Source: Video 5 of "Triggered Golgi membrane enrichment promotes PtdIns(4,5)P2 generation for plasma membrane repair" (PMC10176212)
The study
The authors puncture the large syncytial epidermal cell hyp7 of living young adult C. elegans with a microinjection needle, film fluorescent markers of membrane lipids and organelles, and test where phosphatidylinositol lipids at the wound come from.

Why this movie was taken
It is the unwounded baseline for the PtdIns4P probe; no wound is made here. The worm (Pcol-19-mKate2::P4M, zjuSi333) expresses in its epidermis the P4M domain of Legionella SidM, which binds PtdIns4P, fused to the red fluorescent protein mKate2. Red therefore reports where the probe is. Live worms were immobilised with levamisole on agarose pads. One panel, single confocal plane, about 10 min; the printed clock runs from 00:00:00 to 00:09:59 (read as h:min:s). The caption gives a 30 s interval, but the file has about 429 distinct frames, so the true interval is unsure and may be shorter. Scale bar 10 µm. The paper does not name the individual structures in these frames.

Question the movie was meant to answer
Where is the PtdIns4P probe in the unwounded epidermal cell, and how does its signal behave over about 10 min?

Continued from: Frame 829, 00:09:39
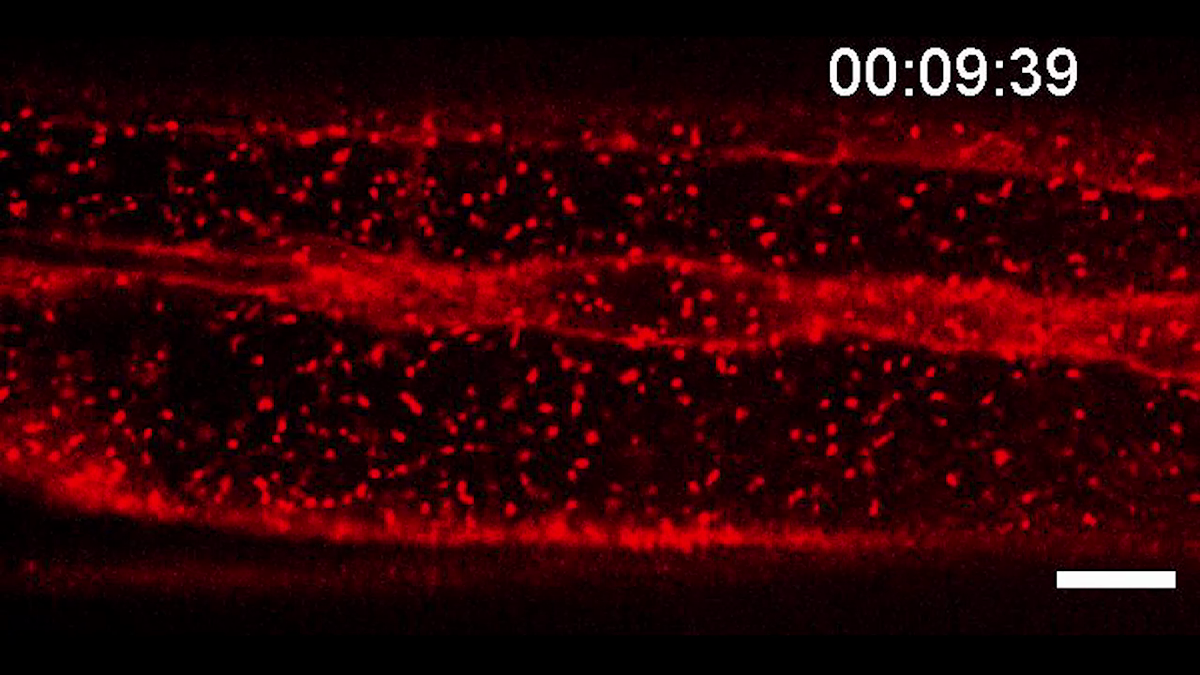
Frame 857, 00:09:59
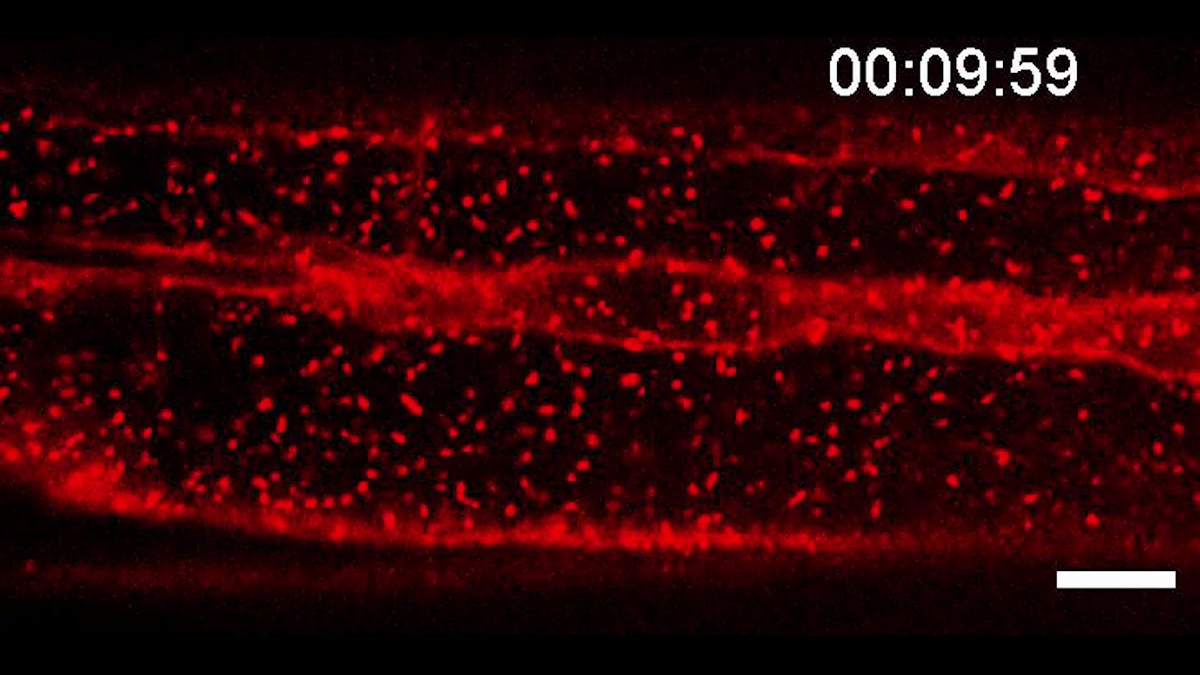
The resting hyp7 settles after its brief contraction and ends the recording with the same large-scale layout as it began. Over these last 20 s P4M keeps marking the margins, band borders and puncta, with no wound-like focus. Most puncta keep their neighbours, including the oblique rod below the band and the curved row just above the thick margin, and the tissue barely moves further, so the recoil is complete.

The short rod meeting the band's lower border stays in place and still joined to it at 00:09:59. That persistence makes a compartment docked at the border, or a stable fold, likelier than a rapidly growing tubule.

Over ten minutes the unwounded cell keeps its compartments in place, but the signal is not strictly flat: the wide dim area ends with about 45% more distinct puncta than at 00:00:00, and the bright interior of the band is about a quarter dimmer. Slow drift or tilt of the focal plane probably explains much of this, since the body edges have also moved relative to the puncta, though a shift of probe toward organelles is not excluded. A large, sustained local enrichment after wounding would still stand out from this diffuse, gradual change.

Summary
Hyp7 is a syncytial epidermis in which PtdIns 4-kinases make PtdIns4P, and Sac1 and PIP5-kinases consume it. P4M reports accessible PtdIns4P plus unbound probe. From 00:00:00 to 00:09:59 the cell kept its broad pattern: bright margins, a lengthwise band with sharp borders, and scattered puncta, with no wound-like focus. Most followed puncta kept their neighbours, so they are probably confined organelles. The body moved twice and carried them passively: a graded slide of 0.6 to 1.2 µm along the body at 02:30 to 02:55, and a twitch that pulled the two halves of the field together by about 1.6 µm between 09:24 and 09:31 and released them by about 09:36. Individual compartments changed shape, often reversibly: a hook that straightened near the thick margin (02:20 to 03:46), a rod that faded and recovered (05:02 to 05:52), and a joined structure in the band (06:05 to 07:33).

On top of this, the balance of signal drifted. Distinct puncta in the wide dim area rose by about 45%, mostly after 03:46, and persistent ones gained contrast, while the band's bright interior lost about a quarter of its intensity. The lower margin moved inward and the upper margin outward by about 1 to 1.6 µm, while most puncta moved sideways by half a micrometre or less, so the plane probably tilted or drifted.

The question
The movie answers this partly. In the resting epidermis, the probe lies at body margins, along the band's borders and diffusely within it, and in many small puncta across the dim regions; this is visible at 00:00:00 and still at 00:09:59. Its large-scale arrangement is stable, and no frame shows a sustained local accumulation. In the authors' wound movies the same probe forms a bright ring around the wound, unlike anything here. Punctate signal, however, rises gradually, so the baseline is not strictly flat. One plane cannot separate focus from biology, and one marker cannot identify the organelles or separate membrane-bound from unbound probe. Steady signal does not measure lipid turnover. Golgi markers in the authors' other movies (MANS-2, TGN-38) also form scattered puncta in this epidermis, so a Golgi contribution is plausible but not shown here.

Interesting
1. Puncta become more numerous and brighter while the band dims. The rise is steepest beside the thick margin and weakest in the middle of the wide dim area, which favours a tilting plane, but organelles may also gain PtdIns4P under immobilisation or illumination. In the authors' unwounded movie of another probe, PH::GFP, puncta did not increase over 10 min, so immobilisation alone need not cause it. I am confident of the change, not of its cause. Repeat with z-stacks, lower light, a non-binding P4M mutant and a second epidermal marker.

2. The band's borders part around a lens-shaped, dim stretch roughly 20 µm long, present throughout. Inside it lies a rounded, punctum-poor patch about 4 to 6 µm across that also persists. The band could be seam, which lies within the lateral epidermis, and the patch a nucleus that excludes the puncta; the PH::GFP worm has a similar band with a dim lens. I am sure both persist, but unsure of their identity. Seam, junction and nuclear markers, with z-stacks, would resolve it.

3. A fine oblique strand runs inward from the upper margin at about the same place from 00:00:00 to 00:09:59, and farther along a faint transverse line crosses from that margin toward the band, also throughout. Each could be epidermal membrane wrapping a neuronal process, or a fold; lasting ten minutes and riding with the tissue, they are unlikely to be transient tubules. Co-image neuronal and epidermal membrane markers, then compare with electron microscopy.

